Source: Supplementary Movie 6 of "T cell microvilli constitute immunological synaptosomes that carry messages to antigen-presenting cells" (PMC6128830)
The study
The authors label microvilli, the thin finger-like projections on the T cell surface, and follow them while T cells interact with antigen-presenting cells or with coated surfaces that stimulate the T cell receptor.

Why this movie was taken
It is one of two live recordings of T cells with dendritic cells (DCs). CD4+ T blasts from wild-type mice were transduced with V5G (green), the membrane protein Vstm5 fused to GFP, used as a microvilli marker; the cell body also appears green. Mouse DCs (red) carry a CellTracker dye (CMRA in the movie legend; the methods name Deep Red) and were loaded with the superantigen SEB, which stimulates T cells. The cells were incubated together for 10 min. Single confocal panel (Zeiss LSM 880). The legend says one image every 30 s for 60 min, but the printed clock runs from 0.00 to 40.13 min. No scale bar is visible in the first or last frame. Any arrows are the authors' annotations.

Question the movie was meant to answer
What happens at the surfaces of the T cell and the DCs while they interact and as the T cell moves?

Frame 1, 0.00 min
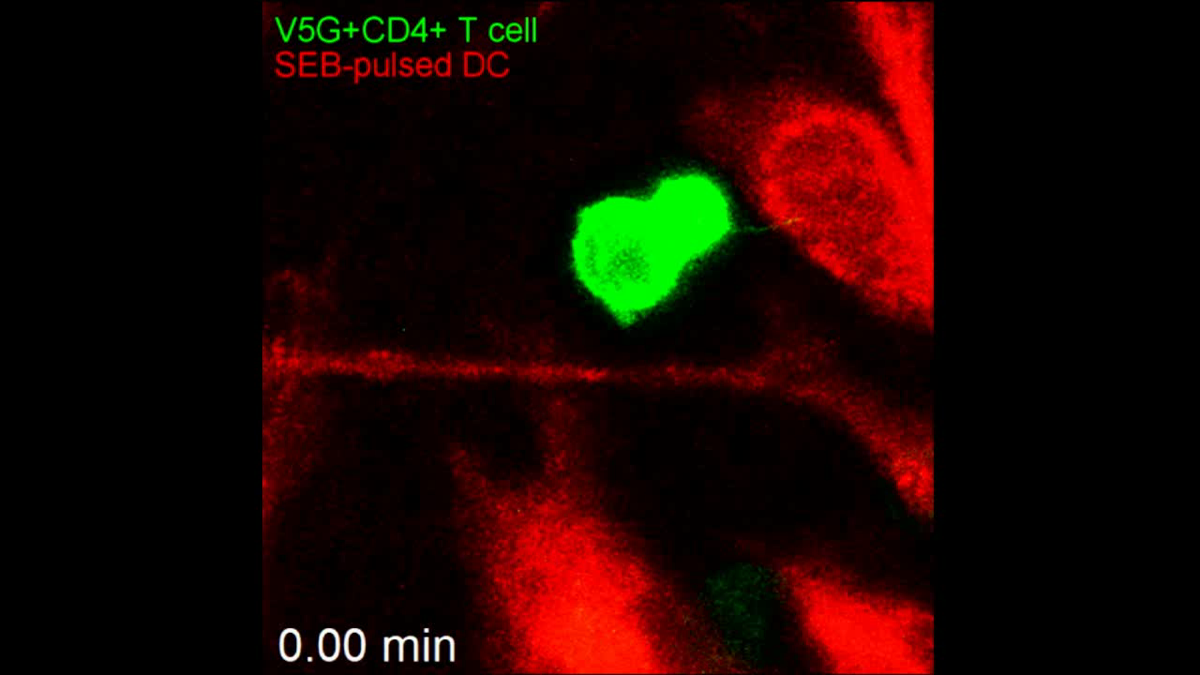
A CD4+ T blast is already linked to a SEB-loaded dendritic cell (DC), although its body stands clear of it: a thin V5G-positive strand runs from one lobe across the gap and ends on or over the DC's margin. T cells normally survey DCs with actin-supported microvilli, whose tips in other studies are rich in T cell receptors. SEB clamps MHC class II on the DC to receptors carrying particular Vβ segments, so a responsive T cell is triggered without its specific peptide. Adhesion and signalling can then halt the cell, but a motile one must peel its membrane away, and the movie tests what becomes of those contacts.

The T cell is bilobed, with a short point at the opposite end, a shape that suggests a motile or recently motile cell. The strand could be an outstretched microvillus or a tether drawn out as the cell backed off after the 10 min co-incubation; one frame cannot tell. V5G saturates the body, hiding any short microvilli there. The DCs are large and spread, and one long dendrite passes near the T cell's pointed end without visible V5G on it. A dimmer cell among the DCs is probably a T cell expressing little V5G.

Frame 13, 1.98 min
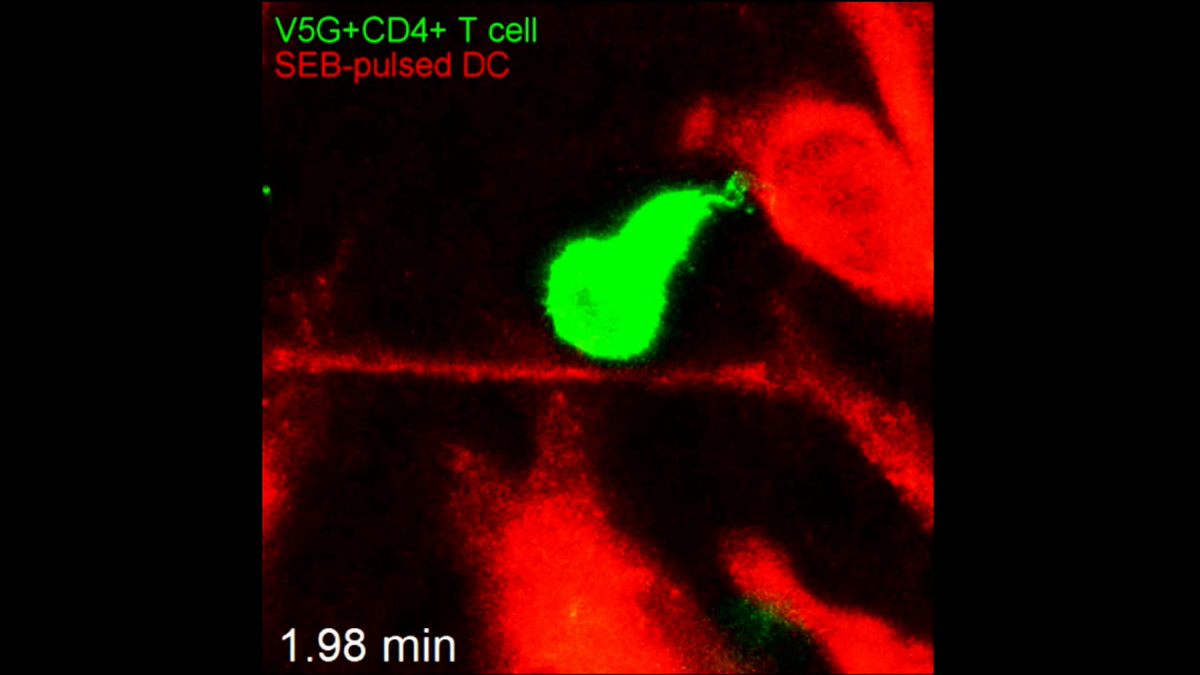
The T cell is crawling away from the DC while its rear stays stuck to it, so the lobe facing the DC is being drawn out into a tail. The larger lobe, whose dim interior is probably the nucleus, advances until it lies against or just over the long dendrite, extending brief spikes on its free edge. This polarity favours a tether pulled from the rear over a probing microvillus.

The original strand persists for about a minute. V5G specks then lie on the DC margin further along, and by 1.98 min the tail ends there in a looped, beaded tangle. Receptor–SEB–MHC and integrin bonds probably hold these tips while actomyosin contraction pulls the rear forward; slack membrane could then curl and bead. The DC's altered appearance suggests a focal shift, so the tangle may partly have come into view rather than newly formed. The beads may still be connected to the cell, so release onto the DC is not yet shown.

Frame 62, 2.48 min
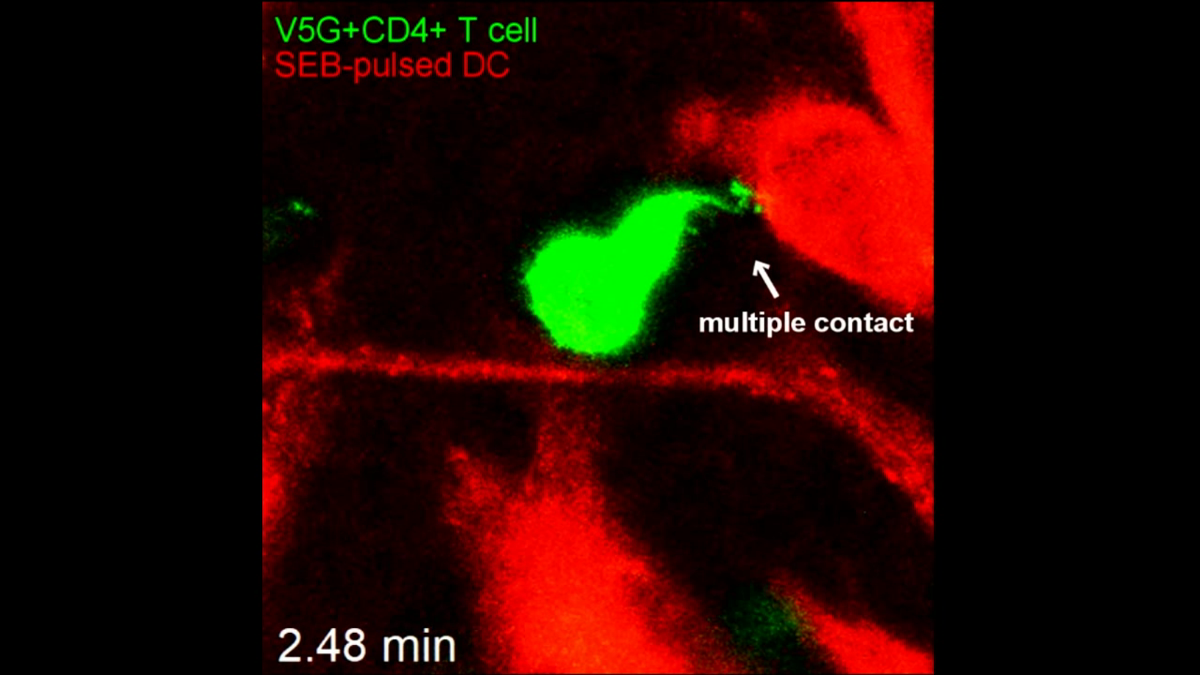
The T cell keeps pulling away from the DC without breaking its hold. In this 30 s step its body shifts by roughly a sixth of its own width, moving alongside the long dendrite without yet overlapping it, while the rear narrows further into a slim neck. The far end stays on the DC margin, where the looped tangle now appears as a few compact V5G-positive clumps, at least one of them touching the DC. The authors label this "multiple contact", which fits attachment through several membrane tips rather than one broad synapse.

Several small adhesions would share the load, so losing one bond cluster need not free the cell. Tension probably straightened the loops, although a small focal change could also alter their look. The clumps still appear joined to the tail, so none has clearly been left behind.

Far from this DC, a dim cell with bright V5G specks comes into view, probably another transduced T cell.

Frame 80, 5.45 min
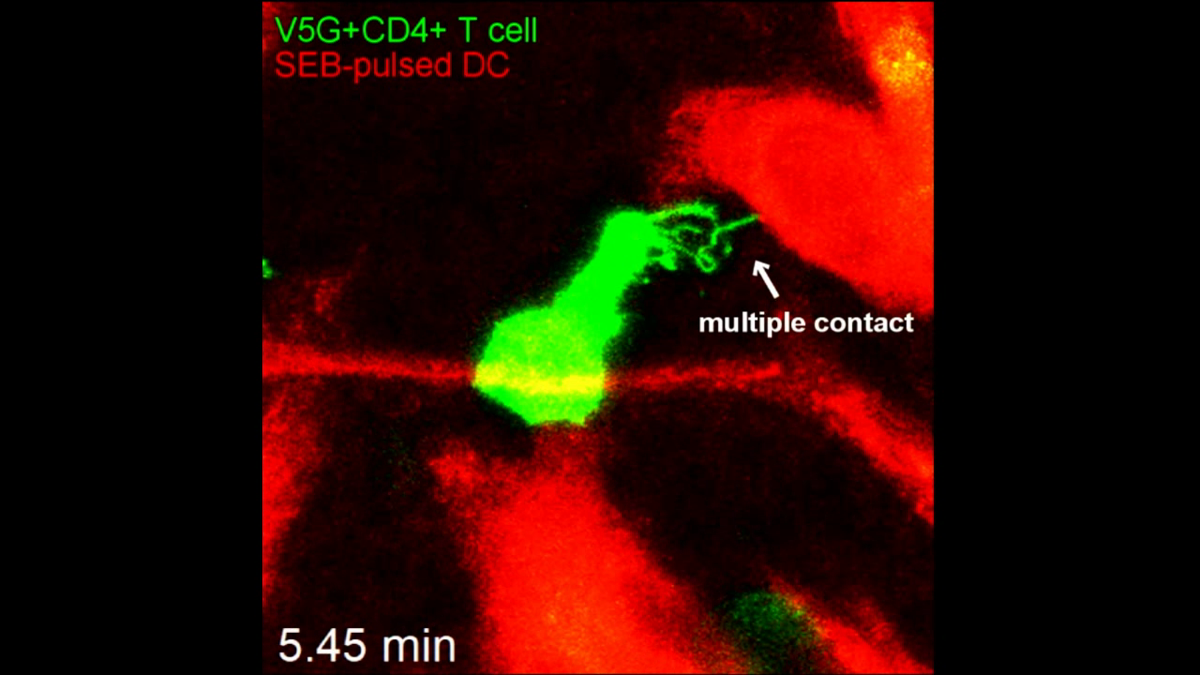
The T cell is now hauling its rear off the DC while its membrane lags behind, so the tail's end frays into a spray of fine V5G-positive strands and loops. The cytoplasm-filled part of the tail pulls back and ends bluntly. Contact with the DC falls from a cluster of V5G points on its margin, still there near 4 min, to one straight strand by about 5 min. That strand is probably under tension, while the curled loops are probably slack microvilli or retraction fibres whose tips have let go, as actomyosin contraction withdraws the rear faster than it reabsorbs membrane.

The earlier margin specks are no longer visible there, either pulled back with the strands or out of focus, so deposition on the DC remains unproven. A tiny speck beside the loops looks detached, but could connect out of plane.

Meanwhile the body moves onto the long dendrite, and by 5.45 min it has carried roughly two fifths of its area across.

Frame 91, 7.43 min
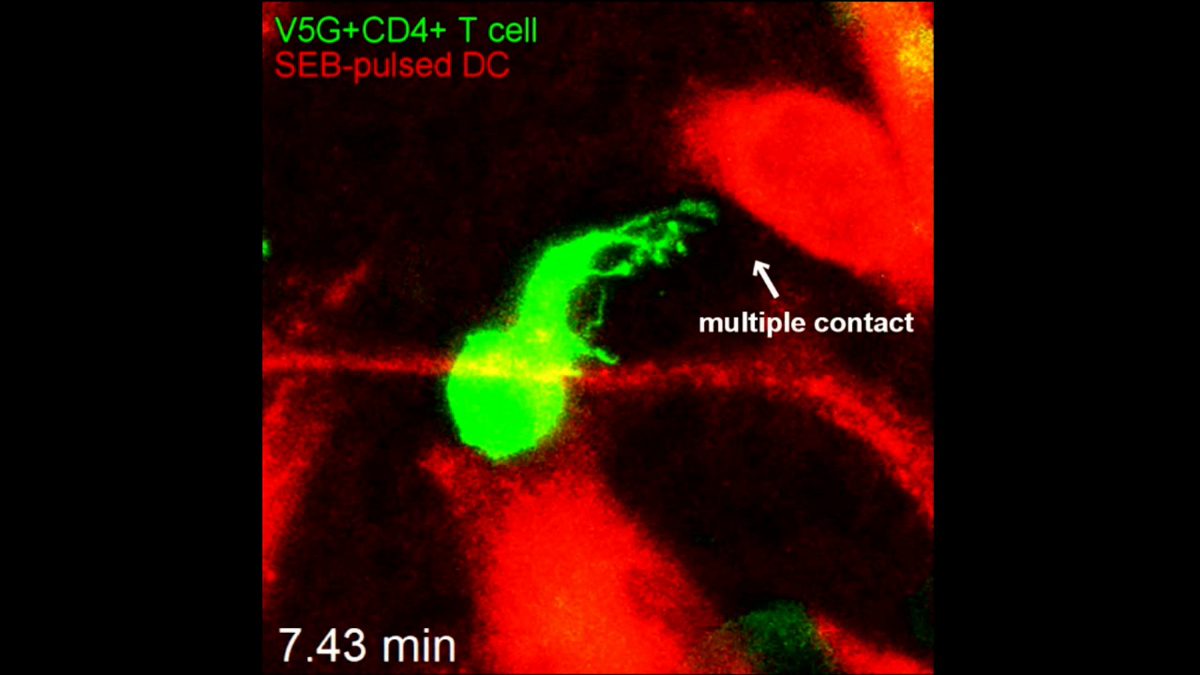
The T cell has carried most of its body across the dendrite and lost its last visible bridge to the first DC, yet it still trails a long tail. The straight strand at that DC's margin is gone by 5.94 min, leaving short curved V5G-positive pieces just off the margin. By 6.44 min the tangle is more compact and has drawn back from the DC. At 7.43 min its beaded strands are drawn out along the tail's axis, the tip roughly an eighth to a sixth of a body width short of the DC. The cell is probably reeling in released membrane, though bonds outside the focal plane could still hold it.

A second attachment may be forming. From 5.94 min a small spike grows from the cell's flank beside the dendrite, and by 7.43 min it is a bright spur with a thin strand running up to the tail. Probably membrane is catching on the dendrite as the body slides past, much as it did on the first DC.

A speck stays isolated in the gap, consistent with a shed fragment, but no V5G is clearly left on the DC.

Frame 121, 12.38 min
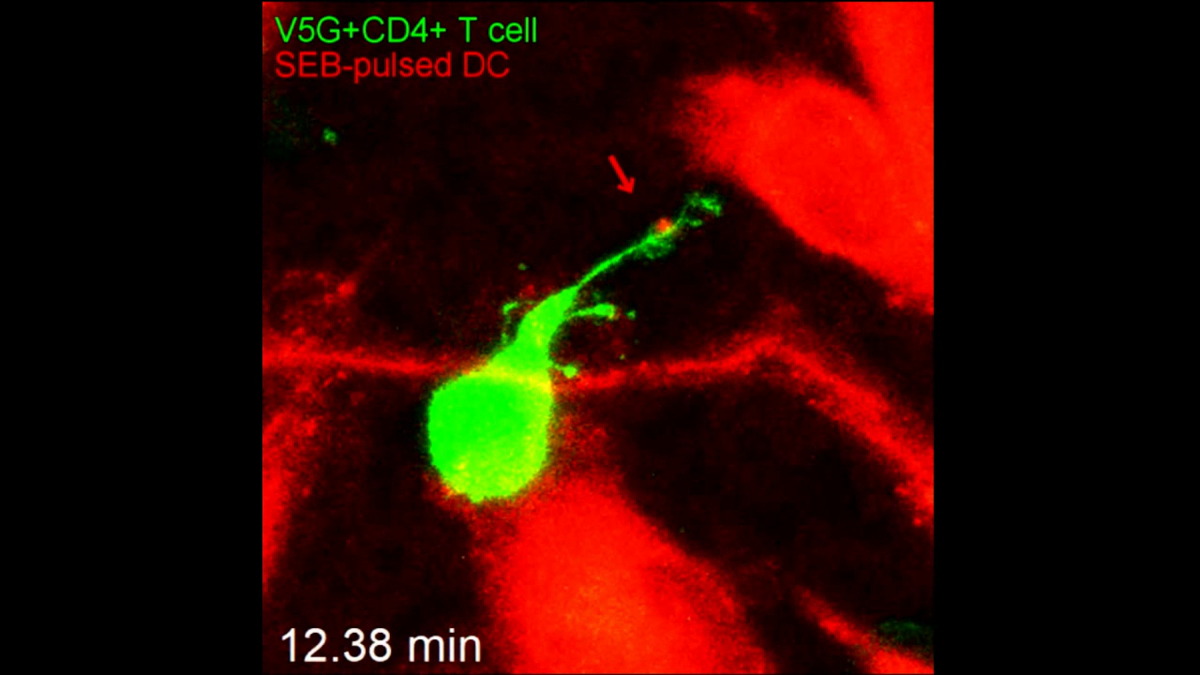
The T cell's tail still seems anchored near the first DC, so crawling stretches it rather than freeing it. The body advances about a third of its width towards the DC ahead, while the tail's far end stays almost fixed just off the first DC's margin. That weakens my earlier reading of reeling in: bonds to an out-of-focus DC process or the substrate may hold the tip as the broad tail thins to a thread.

At 9.41 min DC dye appears abruptly on the tail as two small specks, well short of the first DC. Over the next minute it lies further out along the tail; by 10.90 min it is one compact particle, which shifts slightly back towards the T cell. The authors' arrow marks this place. Its removal from a DC is not seen, so a captured fragment, debris that stuck, or a DC process entering focus are all possible. CellTracker is cytoplasmic, and cytosolic dyes pass poorly in trogocytosis (PMC2806835), so a particle this bright probably encloses cytoplasm rather than membrane alone.

Meanwhile the side loops shorten or break up into stubs with bulbous ends. V5G specks lie apart from them, suggesting that some microvillar membrane is pinching off, but out-of-plane links remain possible.

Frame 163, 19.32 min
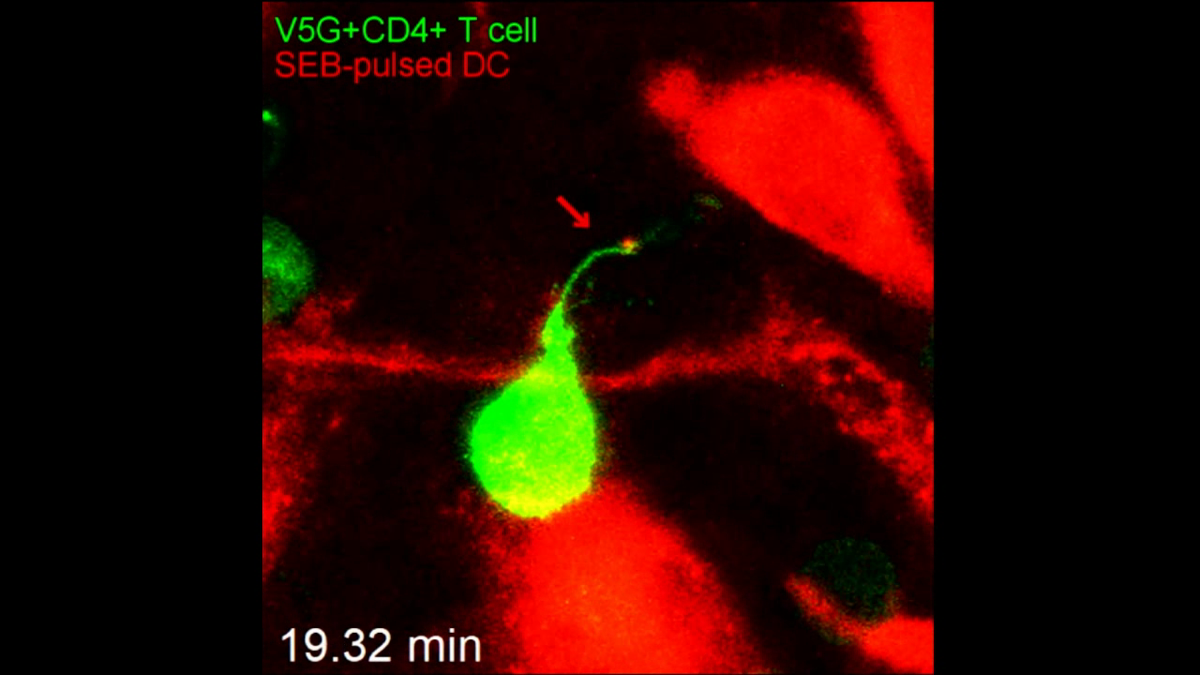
The T cell is drawing its tail in while the far end stays put near the first DC, so the thread between them shifts and thins with the DC particle still on it. Until about 15.85 min the particle hardly moves. Then the body shifts sideways by about a third of its width, further over the DC ahead, and the thread bends into a slack curve. The particle moves about as far towards the T cell, although its sideways motion is opposite to the body's. The thread is therefore probably being reeled in, and the particle is probably fixed to it rather than part of a process still anchored to its DC.

Beyond the particle, the V5G strand dims from about 17.83 min but stays faintly visible out to pieces that hold still just off the first DC's margin. The rest of the thread stays brighter, so bleaching alone is unlikely; this stretch is probably thinning or leaving focus, and a break is not shown.

A fine side strand reaching into the gap breaks into a few V5G specks by about 19 min, which strengthens the case for shed microvillar membrane. One speck overlies faint DC-dye patches near the dendrite at times (14.36–17.34 min), but the overlap comes and goes, so delivery onto a DC is not shown.

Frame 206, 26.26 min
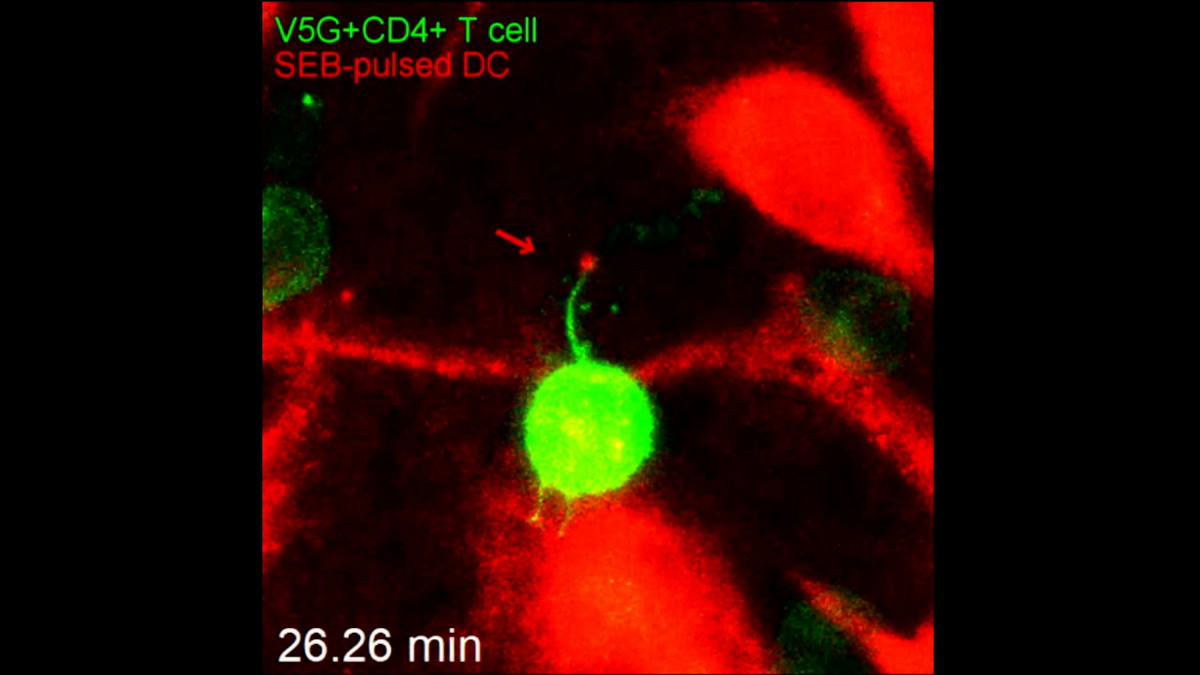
The T cell is pulling its tail into the body and starting to peel off the second dendritic cell (DC). The broad neck shrinks between about 21.3 and 22.8 min, and the body rounds up, leaving only a thin thread. Cortical actomyosin is probably drawing cytoplasm forward faster than the anchored membrane can follow.

After 24.78 min the body shifts sideways and slightly back from the DC ahead. By 26.26 min two fine V5G-positive strands span the gap, with small bright tips on or over that DC's faint edge. They are probably retraction fibres from microvilli still bound there, although newly extended microvilli would look similar.

The DC particle now caps the bright part of the thread and lies about a quarter nearer the body, although the two move in opposite directions sideways. This fits a particle fixed to a thread that is being drawn in. Beyond it, V5G runs unbroken to the remnants near the first DC at 19.8–20.8 min, fades almost to background by about 25.3 min and partly returns at 26.26 min. A thin tether drifting through focus explains this better than severance. Several specks also persist beside the thread.

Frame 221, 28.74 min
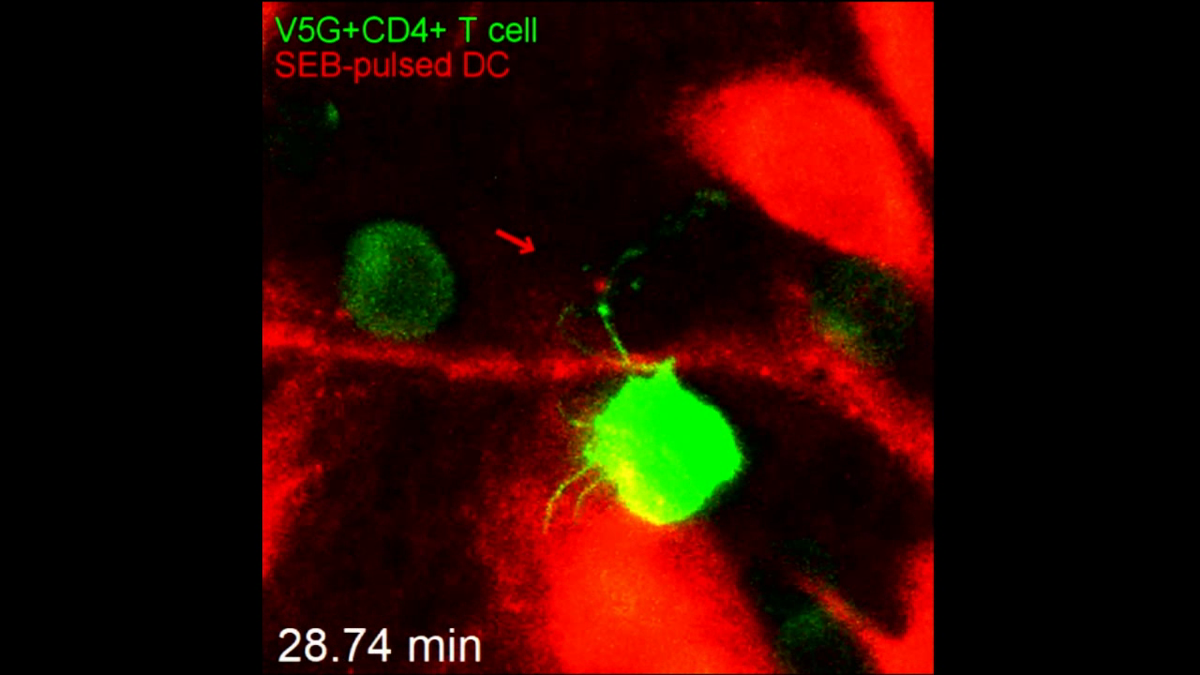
The T cell is now crawling sideways across the edge of the second DC, leaving its microvillar membrane trailing behind. It creeps until 28.24 min, then jumps about a third of its width in 30 s and turns angular, with its rear flank drawn into fine V5G strands. The two strands over the DC's edge lengthen while their tips stay nearly fixed, which favours anchored retraction fibres over new probing microvilli. Actomyosin contraction is probably pulling the rear against receptor or integrin bonds. A small peak beside the dendrite, present from 27.25 min, may be another snagged contact.

The old tail thins into a thread carrying a V5G bead, and a faint side loop stays behind as the body leaves. The DC particle shifts only slightly. Faint V5G shows most of the way between it and the old remnants, so the thread is probably still tethered near the first DC.

Meanwhile a dimmer V5G-positive T cell arrives and slows at the dendrite.

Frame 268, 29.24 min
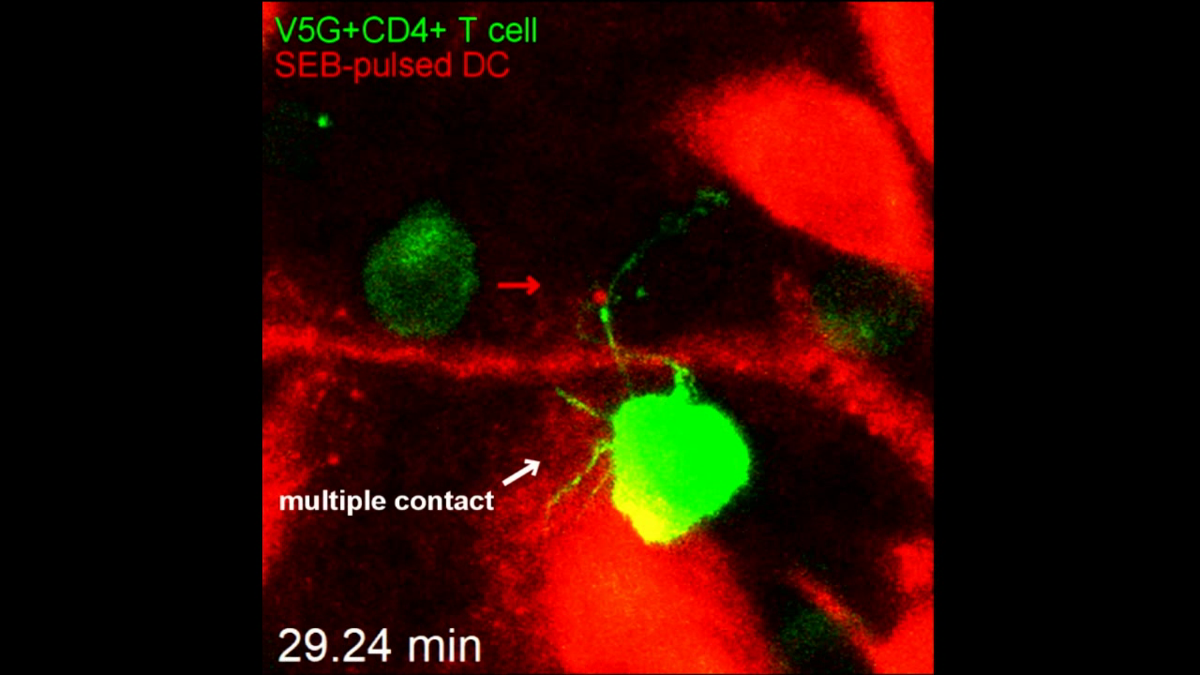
The T cell is pulling against several anchors at once, so its rear membrane tightens into separate tethers rather than letting go. In 30 s the body moves away from the dendrite by about a seventh of its width. The small peak there stretches into a stalk joined to a V5G strand running along the dendrite, which supports a snagged contact. On the flank, a faint curl straightens into a spike, and the longest strand's tip hardly moves as its base recedes. The authors again label this "multiple contact". Scattered receptor or integrin bonds probably share the load, as on the first DC.

The body's front also pushes further over the second DC, so the cell is repositioning while still touching it.

The DC particle shifts slightly towards the T cell with the thread's bead. V5G now runs almost unbroken past it to the old remnants, so the old tail is probably one continuous tether that moves in and out of focus.

